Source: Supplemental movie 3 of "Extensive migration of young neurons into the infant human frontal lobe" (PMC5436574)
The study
The authors examine postmortem human brains from birth onward, using tissue staining, electron microscopy, MRI and live slice culture, to study cells expressing the young-neuron marker DCX around the lateral ventricles.

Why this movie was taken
Fixed tissue cannot show what cells do over time. Neonatal brain slices with short postmortem intervals were infected with adenovirus carrying GFP and filmed by time-lapse confocal microscopy. Green is GFP in infected cells; it does not by itself identify cell type. The captions of S3 and S4 both describe a coronal slice from a brain at birth, at the dorsolateral edge of the lateral ventricle, filmed for 24 h (S2: sagittal slice, cingulate white matter, 18 h). One panel sits in a black border; the asterisk marks a cell chosen by the authors. There are 19 frames and no printed clock. Scale bar inside the panel 50 µm; the corner bar labelled 2.00e4 µm does not appear to apply to the panel.

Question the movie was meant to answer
What do individual GFP-labelled cells do over time in position and shape, if anything, in living newborn brain tissue?

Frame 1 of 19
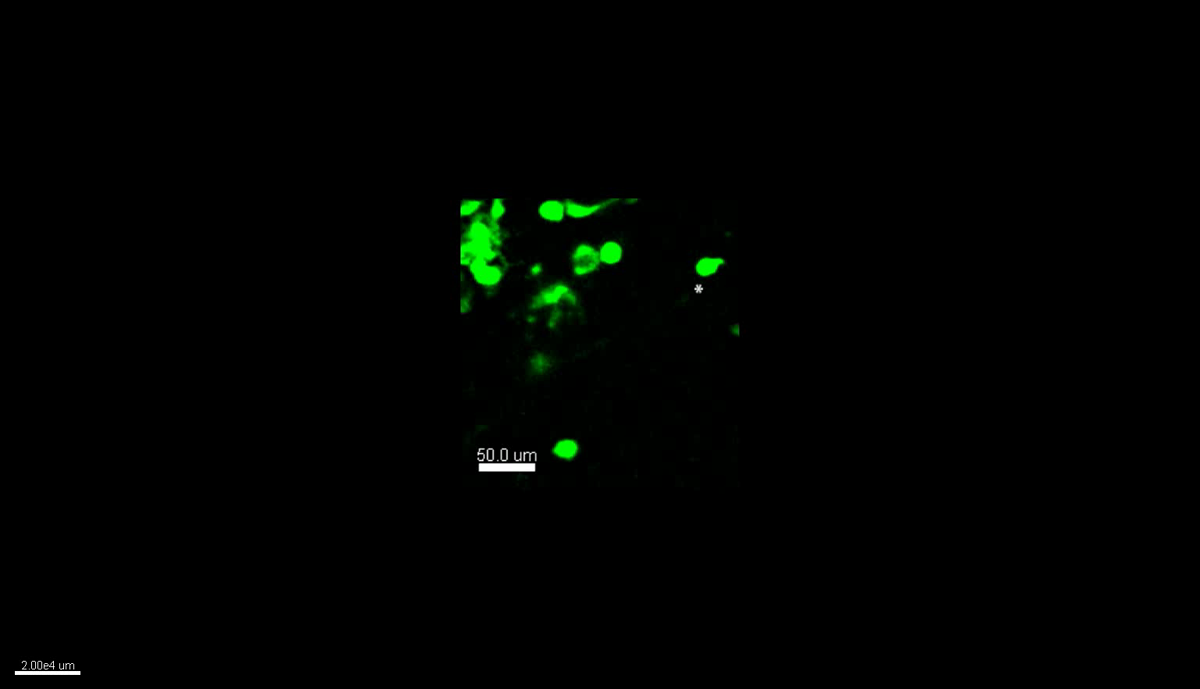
The tissue is newborn human periventricular brain, kept alive as a slice. Around the lateral ventricle wall lie germinal-zone progenitors and glia, and in fixed tissue from this study, cells expressing the young-neuron marker DCX. In other mammals, young neurons migrate by extending a leading process that explores the tissue. Microtubules and actomyosin then draw the nucleus and soma after it in steps, so the cell body advances in jumps separated by pauses. Whether cells in the human brain still do this after birth is what filming can test. GFP shows only that the adenovirus entered a cell and that the cell is making protein. Neurons, glia and microglia could all be labelled.

At the start, the labelled cells are in mixed states. The asterisk sits closest to a barely detectable profile about 10 µm long, so the chosen cell is probably one with little GFP or lying out of focus, and its shape cannot yet be judged. The bright, isolated cell beside it has a compact soma roughly 15–20 µm long (saturation may enlarge it) and a short protrusion pointing away from the dense cluster; polarity in one frame cannot show movement. An elongated cell at the edge of the field carries a longer process. Several others are rounded, including a lone cell far from the cluster, and may be resting, unpolarised or stressed by slicing. One dim cell already has a thin process, roughly 60 µm long, directed toward the asterisk's side of the field. The other dim, irregular profiles could be glia, out-of-focus cells or debris.

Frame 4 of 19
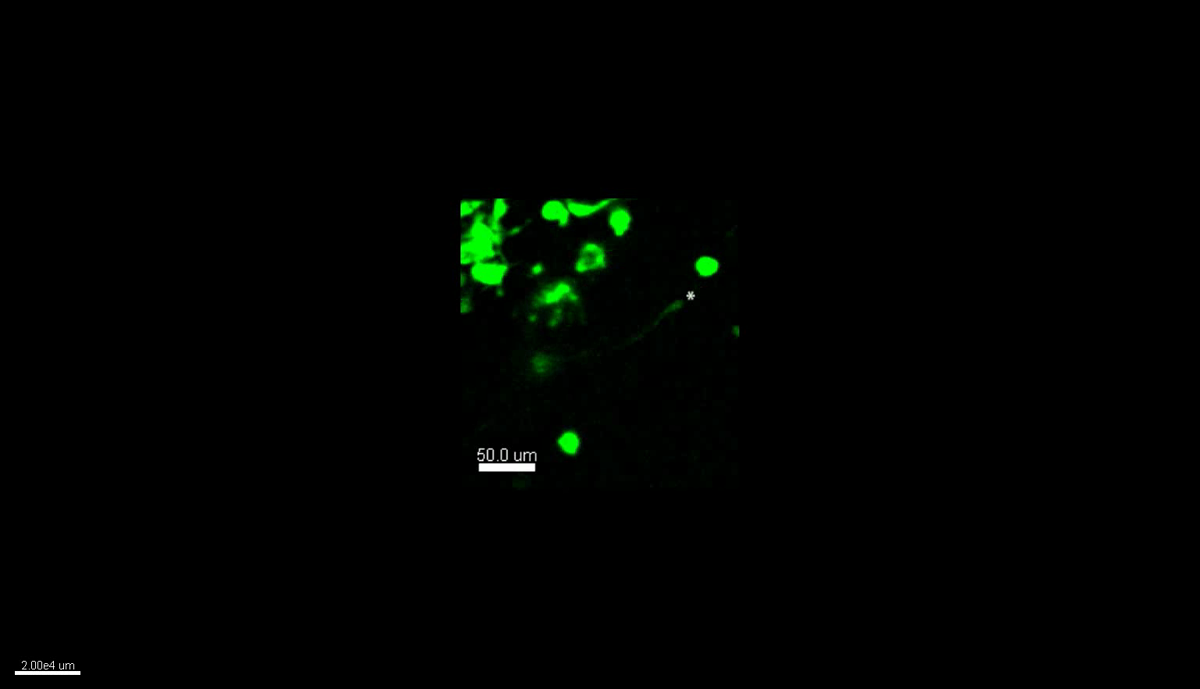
Two kinds of activity have begun in these cells. The asterisked profile, hardly visible at first, has brightened about fourfold into a slender body with a fine process extending from it. This could be a small migrating soma with its process, or a growth-cone-like tip on a long process. GFP build-up or entry into the focal plane probably made it visible, so the brightening alone is not extension. The body itself held still for two frame steps and now lies about 10 µm farther along. Its process, about 50 µm long, lines up with the thin process that the dim cell already had at the start, so the two cells may only seem to share one continuous fibre.

A round cell has clearly moved about 30 µm away from its ring-shaped neighbour, mostly in the last frame step. The neighbour stayed put, so slice drift does not explain it. Such a jump could come from actomyosin contraction, but an amoeboid microglial cell could also move this way; because the asterisked body moved in the same step, a longer gap between those two frames is also possible. The bright cell near the asterisk makes and withdraws short, once forked, protrusions without net travel: its cytoskeleton is active, but it is not migrating.

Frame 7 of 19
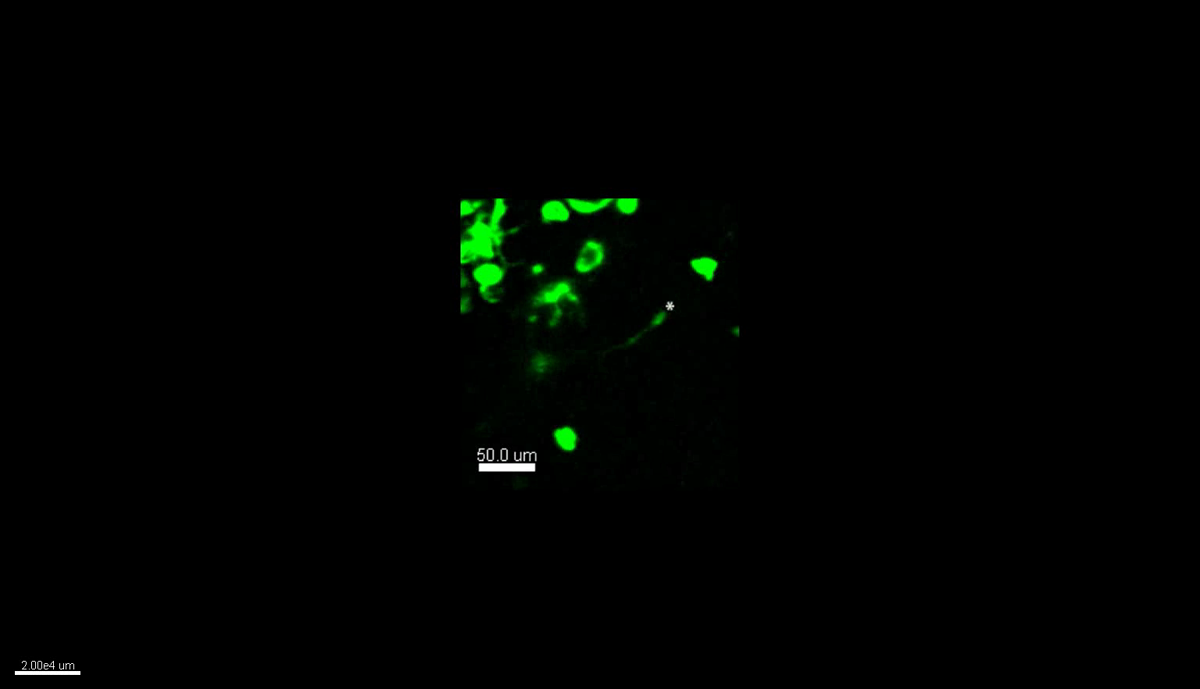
The asterisked cell is now travelling toward its own process, which is how a migrating young neuron moves. Its thickened end has advanced about 18 µm along that process, away from the bright neighbour, at a fairly even 5–7 µm per frame step with no obvious jump or pause. This weakens my growth-cone reading: if the thick end is the soma, the process leads. The front of the process has also moved on, by about 25 µm (rising GFP may exaggerate this), and has reached the place where it meets the dim cell's thin process. The bead now visible on the leading process has not moved while the soma approaches. It could be the swelling that, in other mammals, holds the centrosome ahead of the nucleus, but here that is a guess. A process retracting toward the stationary dim cell, with a bulb at its tip, would look similar; continued travel past that cell, or a front that turns away from it, would argue against it.

The mobile round cell has moved farther from its stationary ring-shaped neighbour, to the edge of the field. The bright cell near the asterisk and the lone cell remodel short protrusions with little net travel, so motile cytoskeletal activity alone does not produce migration.

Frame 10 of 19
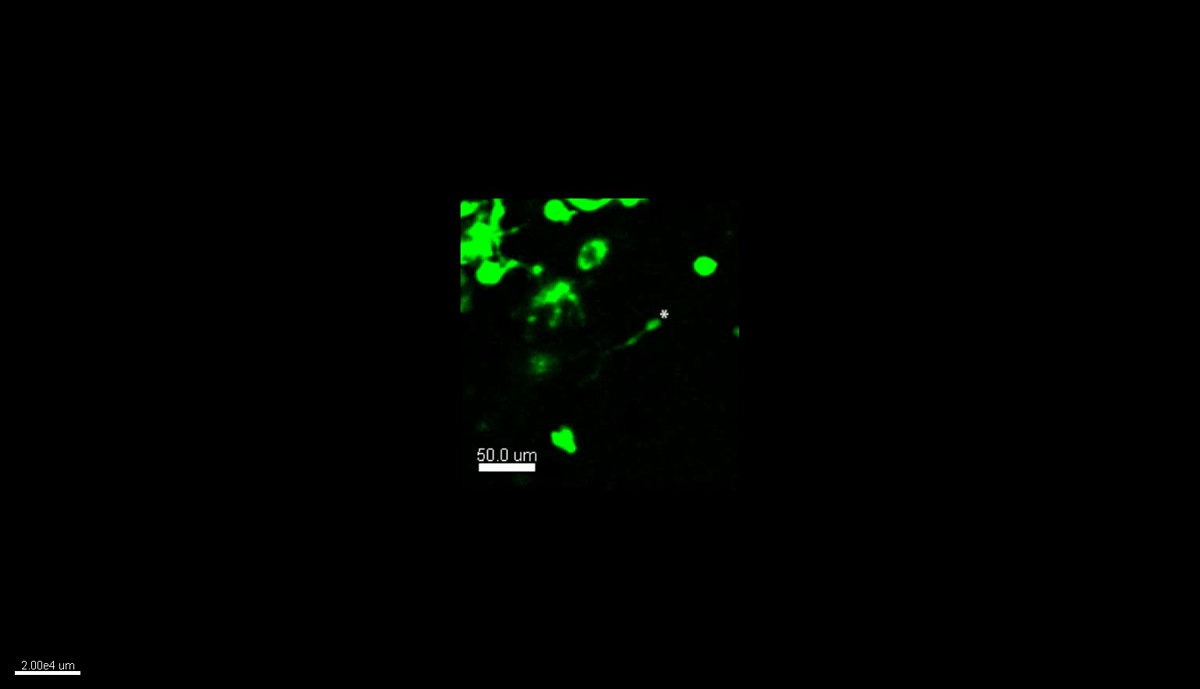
The asterisked cell has slowed its soma while steering its leading process farther ahead, the alternation expected when a young neuron explores before moving its nucleus. Its soma advanced only about 7 µm over three frame steps, 2–3 µm in each, so the even pace I noted earlier did not last. Meanwhile the leading process turned aside at the point where it met the dim cell's process and reached about 30 µm farther into the tissue, although rising GFP or a focus change could account for part of that. Its front is still about 40 µm short of the dim cell, but it is now a separate branch: the dim cell's own thin process remains beside it. This argues against my alternative that the moving process belonged to the dim cell and was retracting into it.

The bead stayed in place and brightened as the soma closed the gap from about 29 to 23 µm. In mouse interneurons, a swelling grows about 13 µm ahead of the soma and lasts about 11 minutes before the cell body enters it (PMC7642122). A bead this far ahead that holds one place over several frames looks more like a simple varicosity or a fixed attachment point.

The bright neighbour withdrew its protrusion and stayed round, while a cell at the cluster's edge pushed out a short one.

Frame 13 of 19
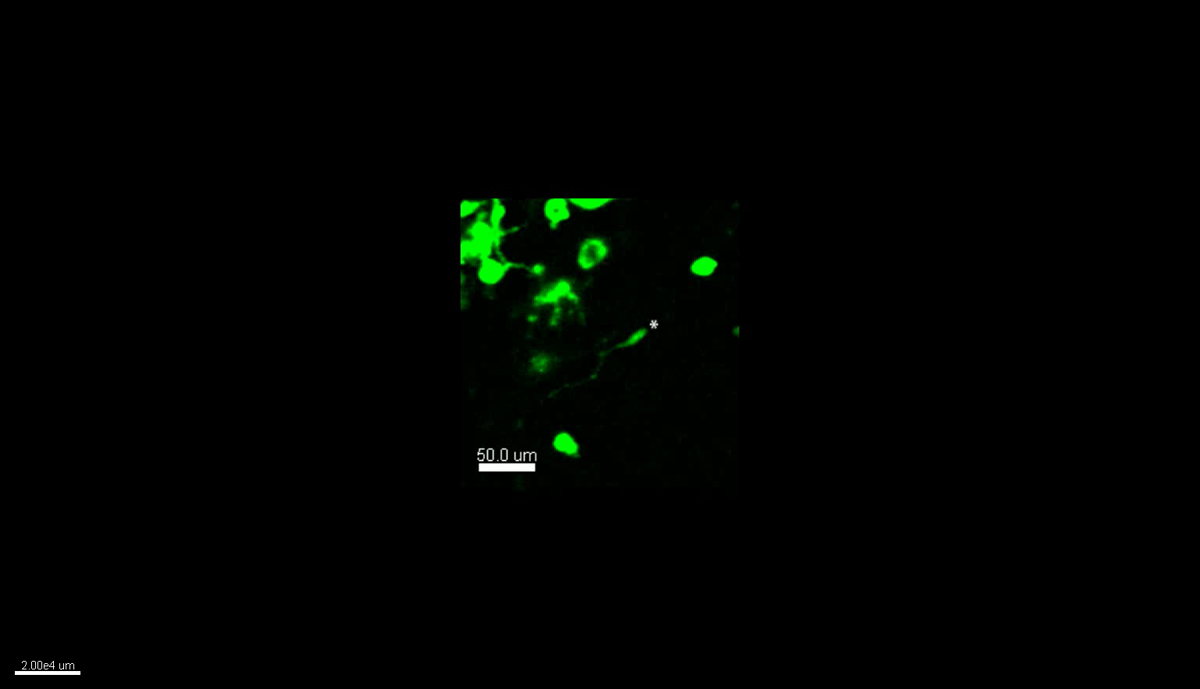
The asterisked cell has now made its largest advance of this interval: its soma has moved up to and merged with the bead ahead of it. The bead stayed in place while the gap closed from about 23 to 14 µm. In the final step, soma and bead became one spindle as the soma's centre jumped about 10 µm, after only 4–5 µm in each earlier step. Its rear edge advanced about 8 µm too, so the body travelled rather than just stretching, although merging with the bead may exaggerate the shift of the centre. This resembles the soma entering a cytoplasmic swelling, but a soma sliding over a fixed varicosity would look the same, and neither nucleus nor centrosome is labelled. Microtubule pulling and rear actomyosin contraction are the probable motors. Mouse interneurons make about 2.5 such nuclear moves per hour (PMC7642122), so if frames are more than an hour apart, one step here could sum several smaller ones.

The leading process extended about 30 µm, mostly before the jump, while its bends held position, suggesting that the shaft is anchored to surrounding tissue. Some of that gain could be brightening GFP. The cell has now passed through faster and slower phases, as migrating young neurons do. The lone cell and the cluster keep remodelling without comparable travel.

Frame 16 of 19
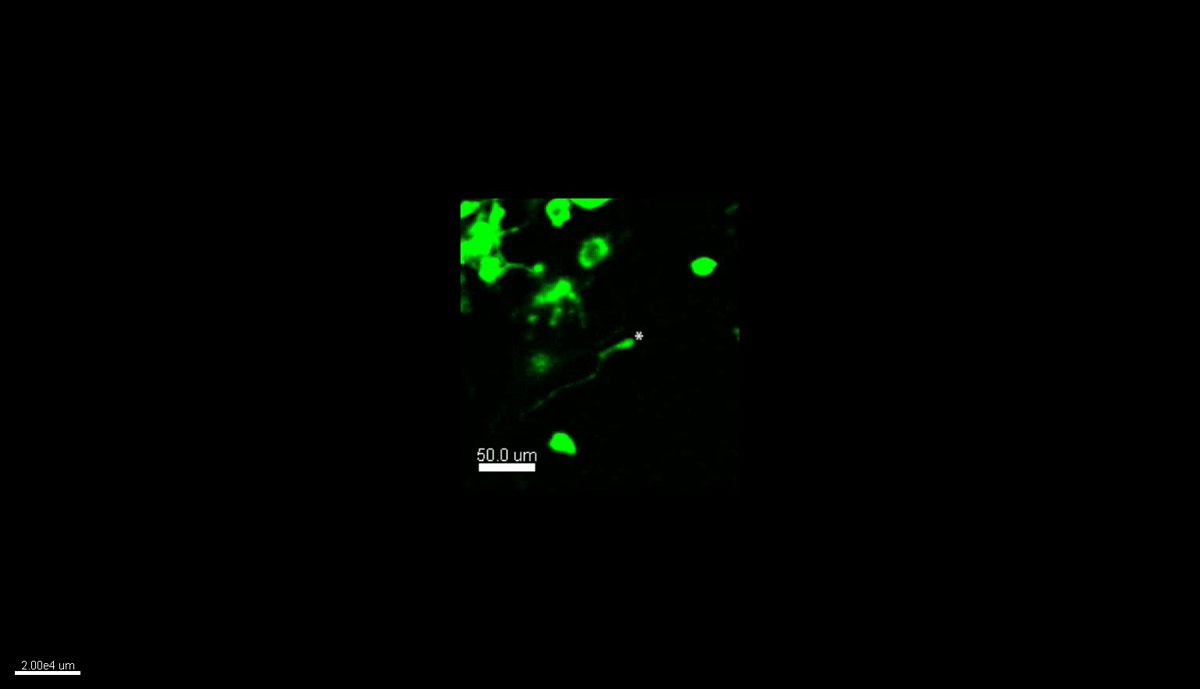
The asterisked cell keeps migrating, and its soma now moves in shrinking steps along the path its leading process has already laid down. The cell body first becomes more compact, shortening from about 19 to 14 µm, as its rear edge comes forward about 6–8 µm while its centre moves about 5 µm. Rear actomyosin contraction after the previous jump would probably look like this. It then creeps on at about 3 µm per step, for a total of about 12 µm, and the bead does not reappear, which supports its having merged with the soma.

The leading process gains roughly 25 µm, mostly before the last step, and then stalls. Its front has now passed the dim cell, at a distance of several tens of micrometres, which further weakens the idea that the process belongs to that cell. Both of its bends hold still as the soma approaches, strengthening the idea of an anchored shaft. A bright node builds up at the first bend, roughly doubling in signal while the second bend does not brighten, and the segment between soma and bend thickens. Cytoplasm may therefore be collecting ahead of the soma, although a fixed varicosity filling with GFP remains possible.

The lone cell briefly extends a small protrusion and withdraws it, while the bright neighbour stays put, so slice drift cannot explain the asterisked cell's travel.

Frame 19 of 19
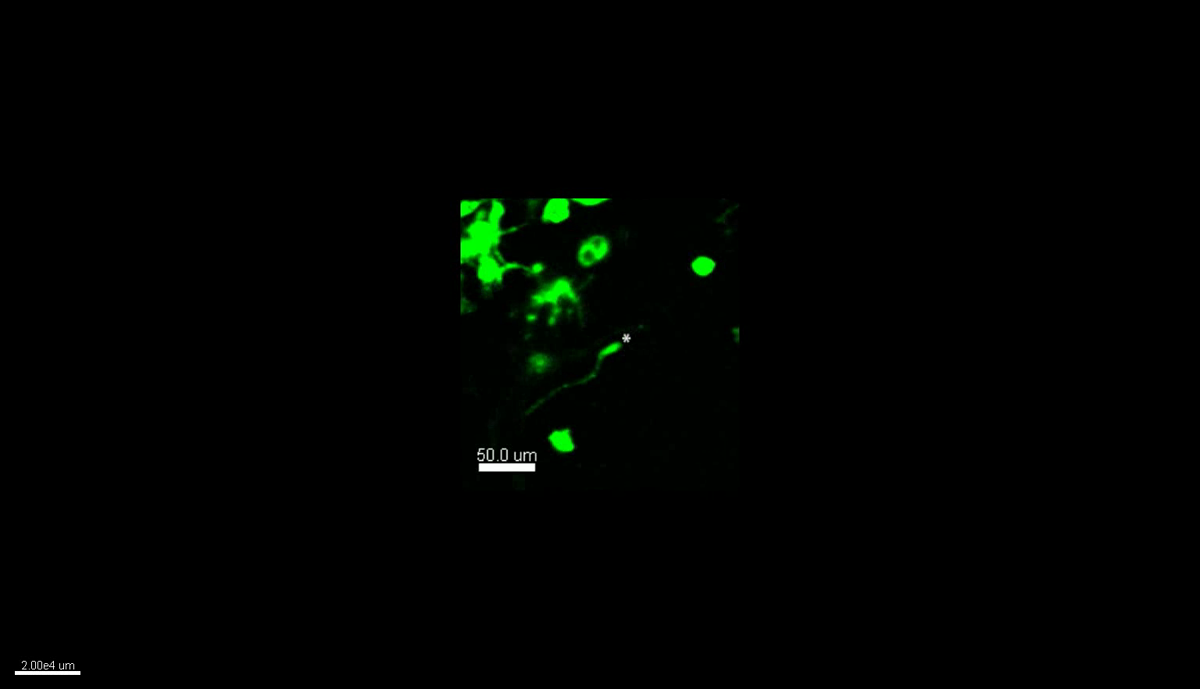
The asterisked cell speeds up again, carrying its soma up to the first bend of its leading process. The soma's centre advances about 2, then 4, then 8 µm in the three steps, so this is an acceleration rather than one isolated jump. Its rear edge advances about 6–7 µm in the last step, so the cell body is travelling and not just stretching. It fills the segment that had thickened ahead of it and merges with the node at the bend. As with the earlier bead, the soma arrives at a bright spot that was already waiting in place; whether the spot is cytoplasm moved forward in advance or an attachment point cannot be told from GFP. Microtubule pulling and rear actomyosin contraction remain the probable, unseen motors.

The leading process, now about 100 µm long, gains no clear length and its bends stay put, so the soma is catching up along an anchored shaft while exploration pauses. The ring-shaped cell changes inside, its single dark space giving way to two. The lone cell reshapes its edge, and the other labelled cells make no comparable journey.

Across the movie, at least one cell in newborn human tissue shows the alternating fast and slow migration typical of young neurons. GFP cannot confirm its identity, and one cell cannot show how common this is.

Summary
Young neurons typically migrate in two parts: a leading process explores, then the cytoskeleton brings the soma after it. The asterisked cell shows this behaviour in newborn human tissue. If 19 frames span 24 h, each step is about 1.3 h. By frame 7 (about 8 h) its small soma is following its process. By frame 10 (about 12 h) the soma slows while the process turns aside where it meets a dim cell's own thin process. At frame 13 (about 16 h) the soma advances about 10 µm and merges with a bead that had waited in place ahead. It then slows while the process extends past the dim cell, and speeds up again (2, 4, then 8 µm per step) to reach the first bend at frame 19 (24 h). From frame 7 to 19 the soma travels roughly 50 µm, averaging about 3 µm/h. Microtubule pulling and actomyosin contraction probably drive this, but neither is labelled. Mouse interneurons make about 2.5 nuclear moves per hour (PMC7642122), so filming this sparsely would blend several into one step. A round cell leaves its ring-shaped neighbour early, without a visible leading process. Others reshape in place.

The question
Labelled cells behave differently. The asterisked cell translocates behind a long leading process in alternating fast and slow phases, most clearly in frames 7, 10, 13, 16 and 19. Its bright neighbour and the lone cell change shape with little net travel, so slice drift cannot explain its path. The cell passes beside the dense cluster, coming from about 165 to 120 µm of it, so this record fits the S4 caption (travelling alongside the cell collection) better than S3 (leaving it). The movie therefore answers clearly that at least one cell migrates, but only partly what cells do in general. Its start is uncertain because the cell is dim before frame 4. GFP does not prove it is a neuron, one cell gives no frequency, and its origin and destination lie outside the record.

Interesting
1. The leading process keeps its bends while the soma advances along it (frames 10–19), and the soma twice arrives at a bright spot that had stayed fixed in the tissue. The shaft may be adhering to vessels, glial fibres, matrix or the dim cell's process, which it meets near the first bend. In cultured mouse granule neurons the soma appears to slide past adhesions before they disassemble (PMC4289176). I am fairly sure the bends hold, unsure why. Co-labelling vessels and glia, or blocking integrins during filming, would test adhesion; a centrosome label filmed every few minutes would show whether the spots are swellings or attachment points.

2. A cell at the cluster's edge gains a visible process reaching a bright body that was already there in frame 1, and the link persists from frame 10 to 19. It could be a contact with another cell or debris, or an existing process filling with GFP. My confidence is low to moderate. A membrane label filmed in finer z-steps, then staining for microglial and neuronal markers, would separate these.

3. The ring-shaped cell has a dark interior, appearing as two spaces from frame 17. Because GFP usually enters nuclei, vacuoles or engulfed material seem possible, suggesting stress or phagocytosis. My confidence is low. Nuclear, lysosomal, IBA1 and cell-death labels would help.

